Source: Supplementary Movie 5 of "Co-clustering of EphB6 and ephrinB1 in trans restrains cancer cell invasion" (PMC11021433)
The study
The authors mix two sublines of the human breast cancer line MDA-MB-231, one expressing EphB6, an Eph receptor without kinase activity, and the other expressing its membrane-bound partner ephrinB1. They film live what happens where the two kinds of cell meet.

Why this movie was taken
It belongs to a set asking what becomes of receptor and ligand after contact, in which EphB6 is compared with the kinase-active receptor EphB1 over 30 min. This is a longer recording of wild-type EphB6 cells with ephrinB1 cells. Cyan: EphB6 tagged with mNeonGreen. Magenta: ephrinB1-HaloTag labelled with the dye JF646. White or pale pink: both signals overlap. Expression of both is induced with doxycycline. Probably lattice light-sheet microscopy, shown as maximum-intensity projections, so depth is flattened. Single panel after a title card. The printed clock, apparently h:min:s, reads 02:19:24 at the end; frame interval and scale bar length are not stated.

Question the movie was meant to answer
Over a longer period, does the location of the receptor and ligand signals change, and if so, in which cells and in what form?

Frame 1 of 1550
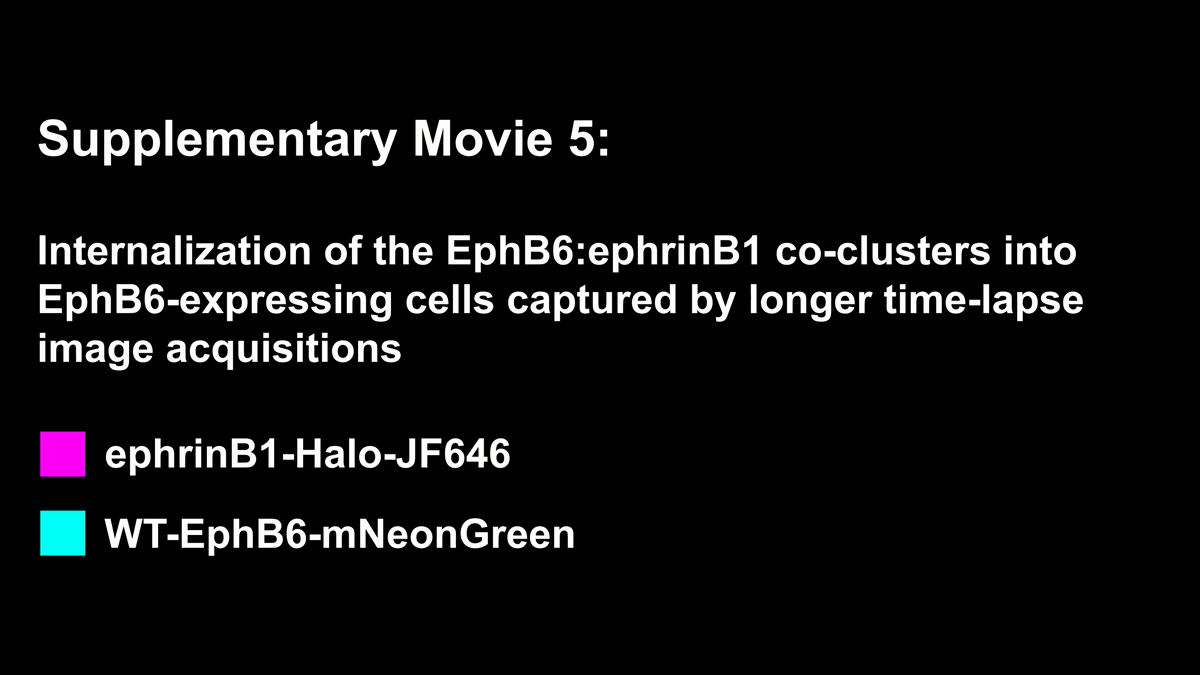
EphB6 and ephrinB1 are both anchored in the plasma membrane, so they can bind across a junction only when an EphB6 cell touches an ephrinB1 cell. In other Eph-ephrin pairs, this binding gathers receptors and ligands into clusters that signal into both cells. Because the two cells are then tethered, they can separate only if the complex is cut, released, or swallowed whole by one partner with a piece of the other's membrane (trans-endocytosis). With kinase-active Ephs, receptor signalling to the actin cytoskeleton commonly helps drive that uptake and repulsion. EphB6 lacks catalytic activity, so any uptake would have to rely on something else, perhaps a partner kinase, the ephrin side, or the endocytic machinery directly.

Each doxycycline-induced MDA-MB-231 subline supplies one labelled protein, so ephrinB1-Halo inside an EphB6-mNeonGreen cell would mark transfer from a neighbour. Overlapping signals alone would not prove internalization, because the projection flattens depth; puncta leaving the junction and travelling with the EphB6 cell would be stronger evidence.

The cells' state cannot be judged yet, since this frame is only the title card. It announces co-cluster internalization into EphB6 cells, which is the authors' conclusion and remains to be tested against the coming frames.

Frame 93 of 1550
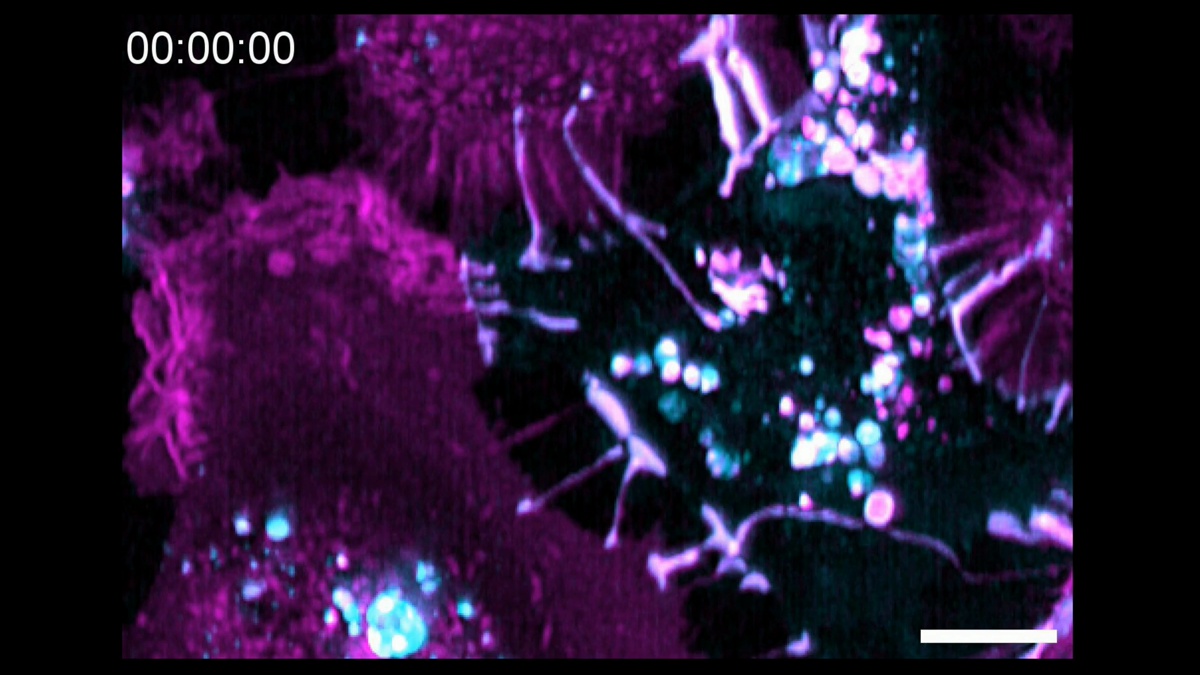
By the start of the recording, the two cell types have already been engaging: EphB6 and ephrinB1 are concentrated together in thick, branched strands where the cells meet, some running along thin processes that bridge the gaps. EphrinB1 remains spread over its own cells' membranes and ruffles, whereas the central EphB6 cell's surface is dim beside the clusters, consistent with ligand capturing much of its receptor.

Round, vesicle-like bodies carrying both proteins crowd the EphB6 cell away from these strands. They are probably endosomes or lysosomes filled by earlier trans-endocytosis, though the projection cannot exclude surface clusters. Their receptor-to-ligand ratios vary, perhaps through different cargo, degradation or acid dimming of mNeonGreen.

One ephrinB1 cell also overlaps with EphB6-rich bodies, including a large one, so reverse transfer or overlying EphB6-cell material remains possible. This single time point shows no movement; strands must be seen leaving contacts to establish uptake and its direction.

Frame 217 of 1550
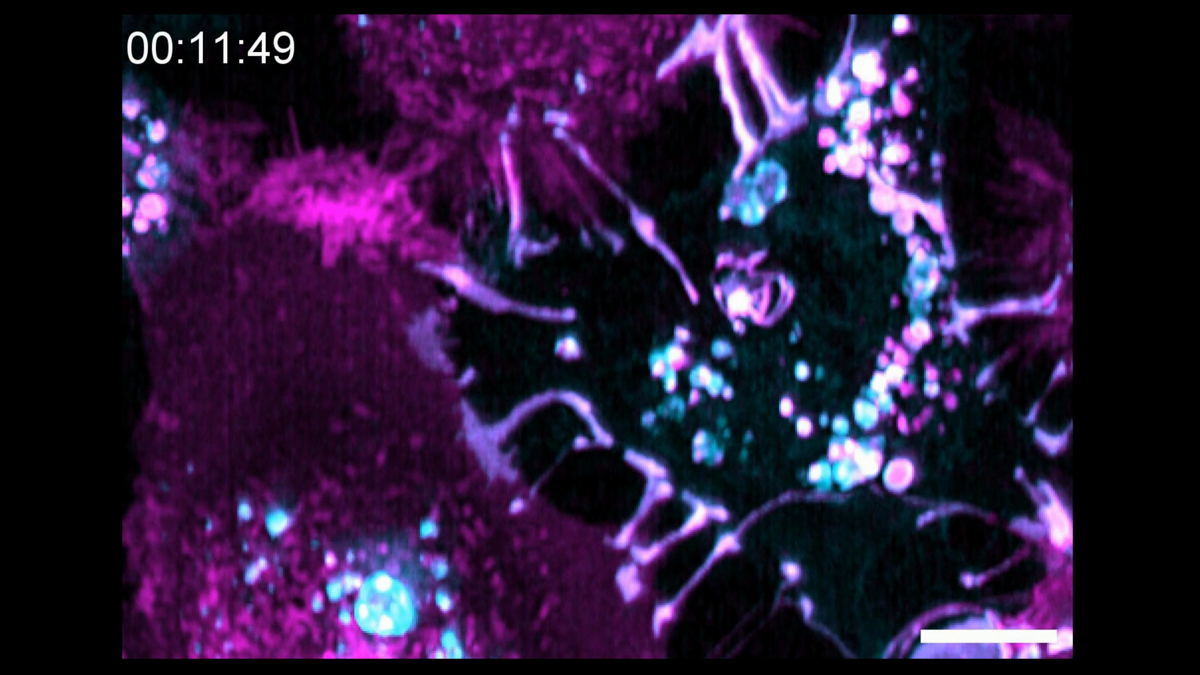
The contacts are being remodelled rather than dismantled: EphB6-ephrinB1 clusters behave as persistent tethers that bend, merge and slide as the cells pull on them. At the left ephrinB1 cell's border, a comb of short strands gives way to one thicker strand, and the neighbouring branched strand bows into an arch. From about 6-8 min, broad co-labelled patches also appear along that border, probably where membranes newly appose and receptor and ligand cluster within minutes. This cell meanwhile loses its outer ruffles and concentrates ruffling near the upper ephrinB1 cell, so actin protrusion continues despite the tethering.

Inside the EphB6 cell's outline, the dual-labelled bodies shuffle and regroup, like vesicles moving along cytoskeletal tracks, but keep both proteins. An ephrinB1-rich clump opens into a looped cage, perhaps folded or tubulated membrane on the surface or partly engulfed. No strand clearly breaks off to become a vesicle, so uptake remains unproven. The EphB6-rich body over the lower left ephrinB1 cell persists too, leaving reverse transfer open.

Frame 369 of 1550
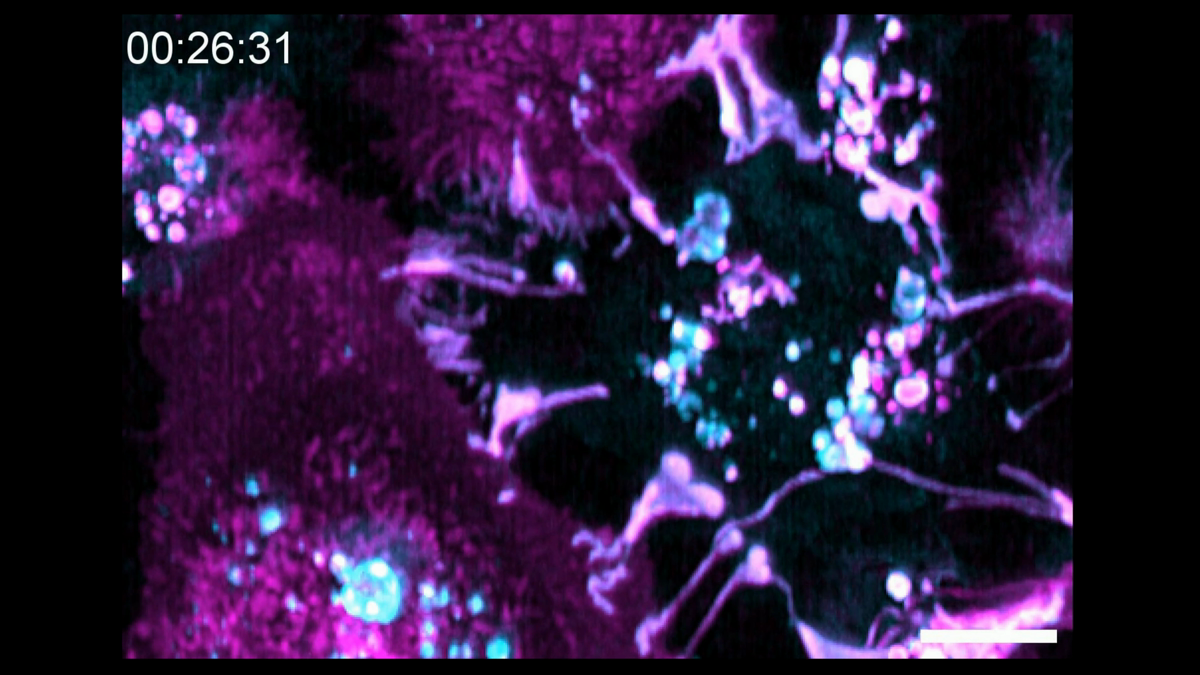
The contact clusters are coalescing, probably as the pulling that stretched them eases. The arched strand at the left ephrinB1 cell's border collapses between about 14 and 18 min into a compact, thick piece. Just below, neighbouring strands swell from about 16 to 19 min into round lobes still joined to stalks at the border. This gathers EphB6-ephrinB1 membrane into bulky masses that could precede engulfment, but folding or slackening would look the same. The broad patches higher on this border fray into fingers, probably as they come under tension, and the ruffles beside them subside.

In the EphB6 cell, the looped cage crumples into a tangle. A large, ephrinB1-rich ring-shaped body moves up into a group of similar bodies after about 21 min, consistent with vesicle transport, although its uptake was not seen. A second EphB6 cell, at the left edge, also holds many dual-labelled bodies, strengthening the link with EphB6 cells, but the EphB6-rich body over the lower left ephrinB1 cell persists.

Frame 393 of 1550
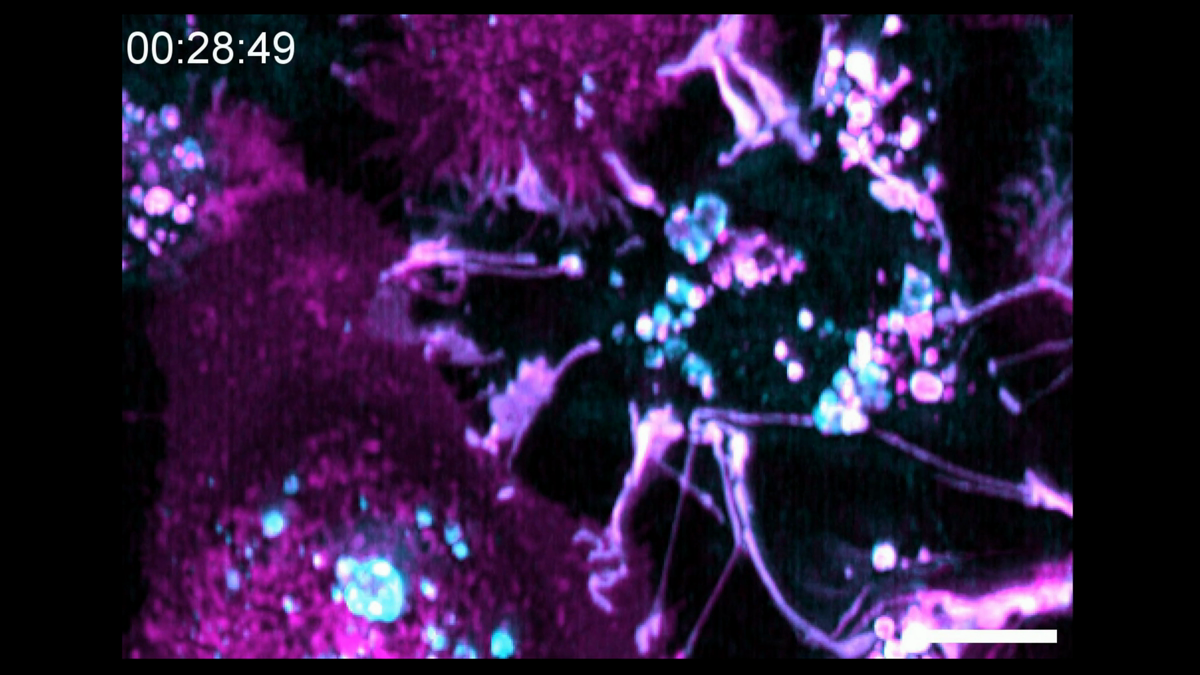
The contacts are under renewed pull, and the bulky lobes at the lower border turn out to be reversible rather than a committed step toward engulfment. Between about 26:45 and 27:40, the lobed mass stretches, joins the neighbouring strands, then tightens into a compact knot with spiky edges. Those strands swing up toward the EphB6 cell, and its wavy process straightens, probably as slack is taken up by actomyosin contraction; which cell pulls is unclear. The arrangement then largely holds, so the EphB6-ephrinB1 tethers redistribute load without visibly letting go.

A better candidate for release is the strand from the upper ephrinB1 cell: its thin link to puncta on that cell disappears by about 27:40, leaving a short, thick, dual-labelled piece near the EphB6 cell. Scission or retraction could explain this, and entry is not shown. The ephrinB1-rich tangle becomes more beaded, consistent with tubules breaking into vesicles but also with continued crumpling.

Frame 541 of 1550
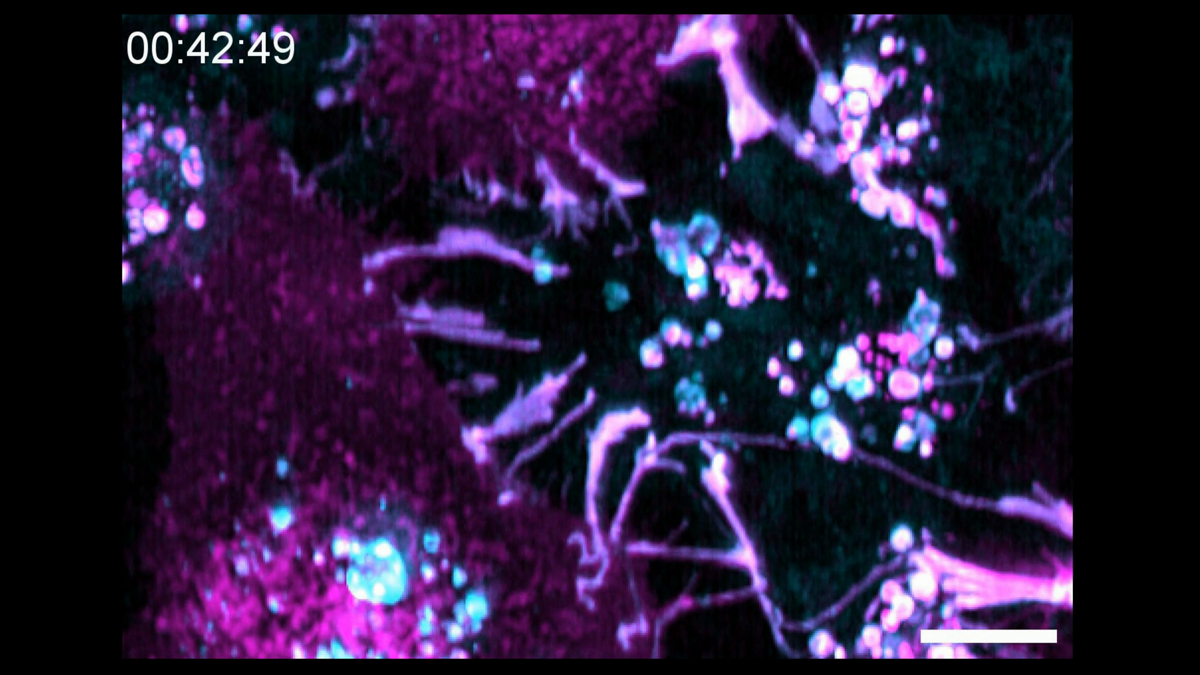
The ephrinB1 cells are drawing back while their bound contacts hold, so EphB6-ephrinB1 strands come to resemble retraction fibres. The left ephrinB1 cell's lamella recedes, and its contact patches become straight, parallel spikes pointing into the EphB6 cell. The upper ephrinB1 cell's fine fringe gives way to fewer, thicker dual-labelled strands. Cell withdrawal probably stretches membrane that bound receptor and ligand keep attached. My earlier candidate for release is weakened, since that strand again reaches the upper cell's border. The lower strands join at about 31 min, then part and bow.

At the lower right, round dual-labelled bodies cluster in dim EphB6-cell territory beside a thick contact that frays into parallel strands by about 41 min. Several already sit there at 29 min, and later ones come in across the lower field edge. The growing group therefore looks like an arriving pack of vesicles, and its growth does not show bodies budding from the contact.

Inside the central EphB6 cell, the ephrinB1-rich patch beside the ring-shaped body loosens into clumps and regathers, with small puncta around it throughout. Vesicles moving apart and together would do this, so no lasting fission is shown.

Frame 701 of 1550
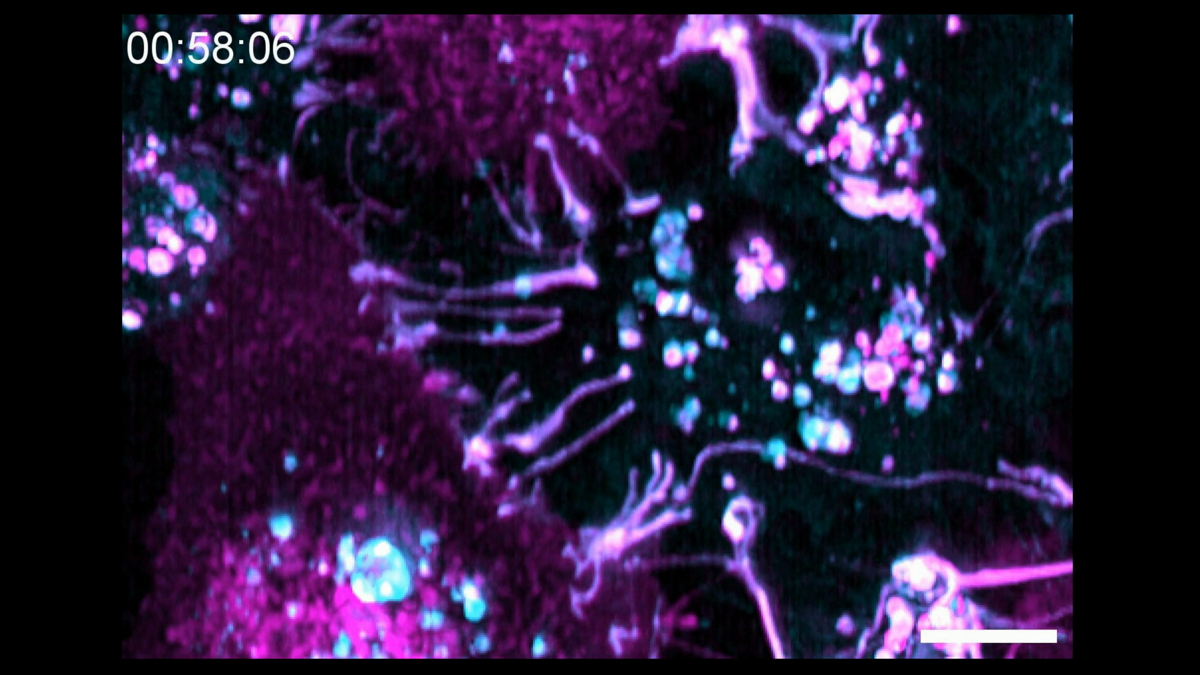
The EphB6-ephrinB1 contacts are being drawn out and split into separate fibres, so engagement persists while the joined membrane is remodelled. Along the left ephrinB1 cell, sheet-like patches narrow into long fibres with knobbed tips reaching further into EphB6-cell territory. By about 50-53 min, the arched strand below opens into a brush of fingers on a shared root. Actin-driven pulling probably does this, from either cell. The neighbouring strand loses its link to the EphB6 cell's process, shortens and curls into a loop, as if tension were released at one end; it stays outside the vesicle clusters.

One dual-labelled body makes a round trip. It leaves the EphB6 cell's vesicle group at about 51:30, reaches the fibre tips within a minute, stays against them until about 56 min and is back near the group by about 56:40. It already carries both proteins before it touches a fibre, so a body seen leaving a contact need not have budded from it. The ephrinB1-rich tangle compacts into fewer, rounder lobes, consistent with vesicle fusion or crowding. At lower right, another ephrinB1 cell comes into view as the thick contact there narrows to a cable beside the dual-labelled bodies, making it a plausible ligand source. At upper left, dual-labelled strands and bodies appear beside the upper ephrinB1 cell, probably with another EphB6 cell.

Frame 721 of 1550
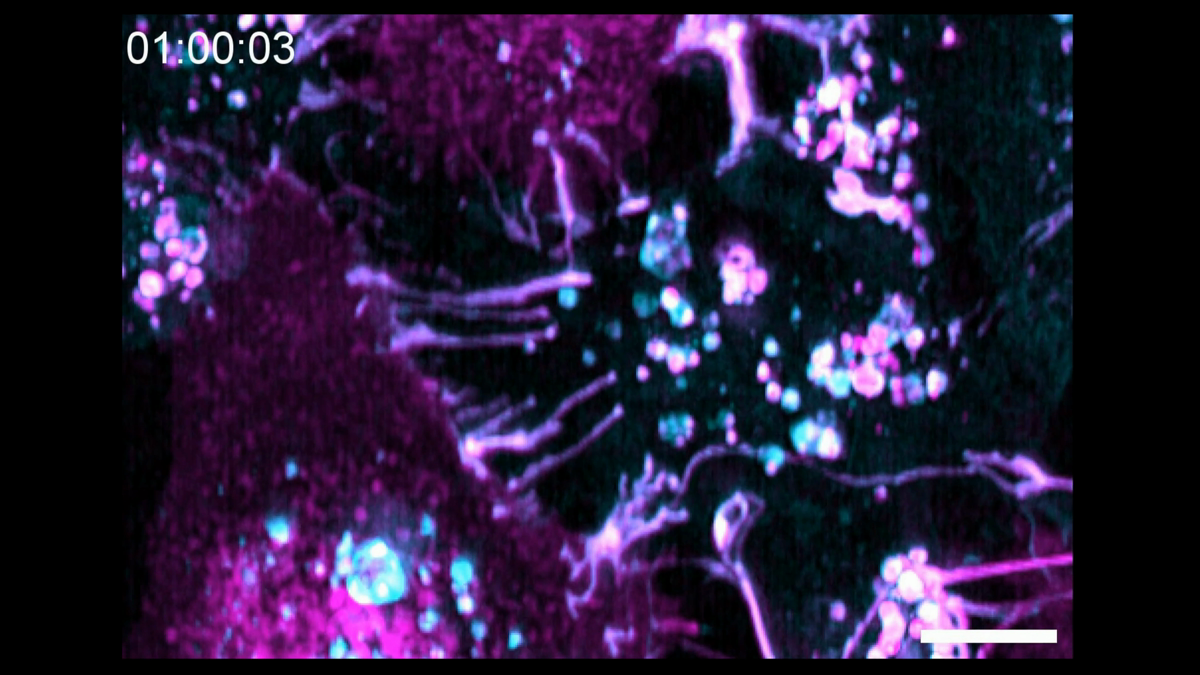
The EphB6 cell shuttles small dual-labelled carriers in both directions while the contacts largely hold. One punctum, already separate from the curled strand's tip at 58 min, advances fairly steadily to the EphB6 cell's long process and just past it toward the vesicle groups by 1 h. That is the inward path expected of trans-endocytosed EphB6-ephrinB1, probably motor-driven, but its release from the strand was not seen. A second punctum meanwhile moves from beneath the vesicle group outward across the same process, so direction alone cannot prove fresh uptake; either could also ride on the cell surface.

An EphB6-rich body runs back and forth along the left ephrinB1 cell's upper fibre: it is at the tip at about 58:40, part-way back for the next minute, and at the tip again by 1 h. The bodies beside the fibres therefore patrol them without a net direction. Nearby, two stacked EphB6-rich lobes draw into one speckled body, consistent with endosomal fusion or crowding. At lower right, the ephrinB1-rich cable thins where it meets clustered round bodies, which fits stretching or transfer of membrane into them.

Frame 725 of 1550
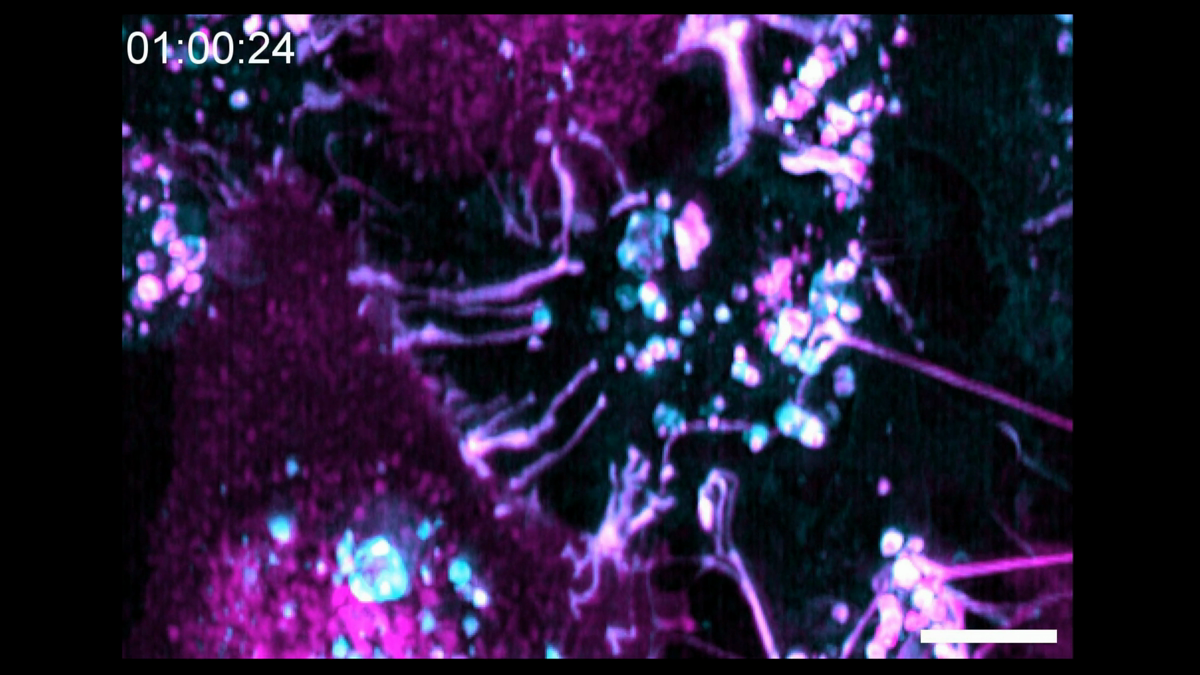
The central EphB6 cell abruptly recoils: its far side, away from the left ephrinB1 cell, shifts inward within about 20 s of 1:00:03, then largely holds. Its vesicle groups move together, furthest on that far side, while the left ephrinB1 cell stays put, arguing against a stage jump. The long process's forked, dual-labelled junction appears to be dragged into the nearest vesicle group, trailing a straight, taut fibre toward the outer contact. The near half folds into angular segments but still meets the brush of fingers. A weak adhesion probably gave way under actomyosin tension, leaving EphB6-ephrinB1 tethers to stretch. The restless surface of the upper ephrinB1 cell changes no more than in any other interval, so a recording gap of minutes is unlikely and the snap is probably real.

The dual-labelled bodies' shared displacement strengthens the case that they belong to this EphB6 cell, inside or firmly attached. It is bulk movement, not motor-driven uptake. The lower-right cluster and the EphB6-rich bodies over the left ephrinB1 cell barely move, so they are probably mechanically separate from it, keeping reverse transfer possible for the latter.

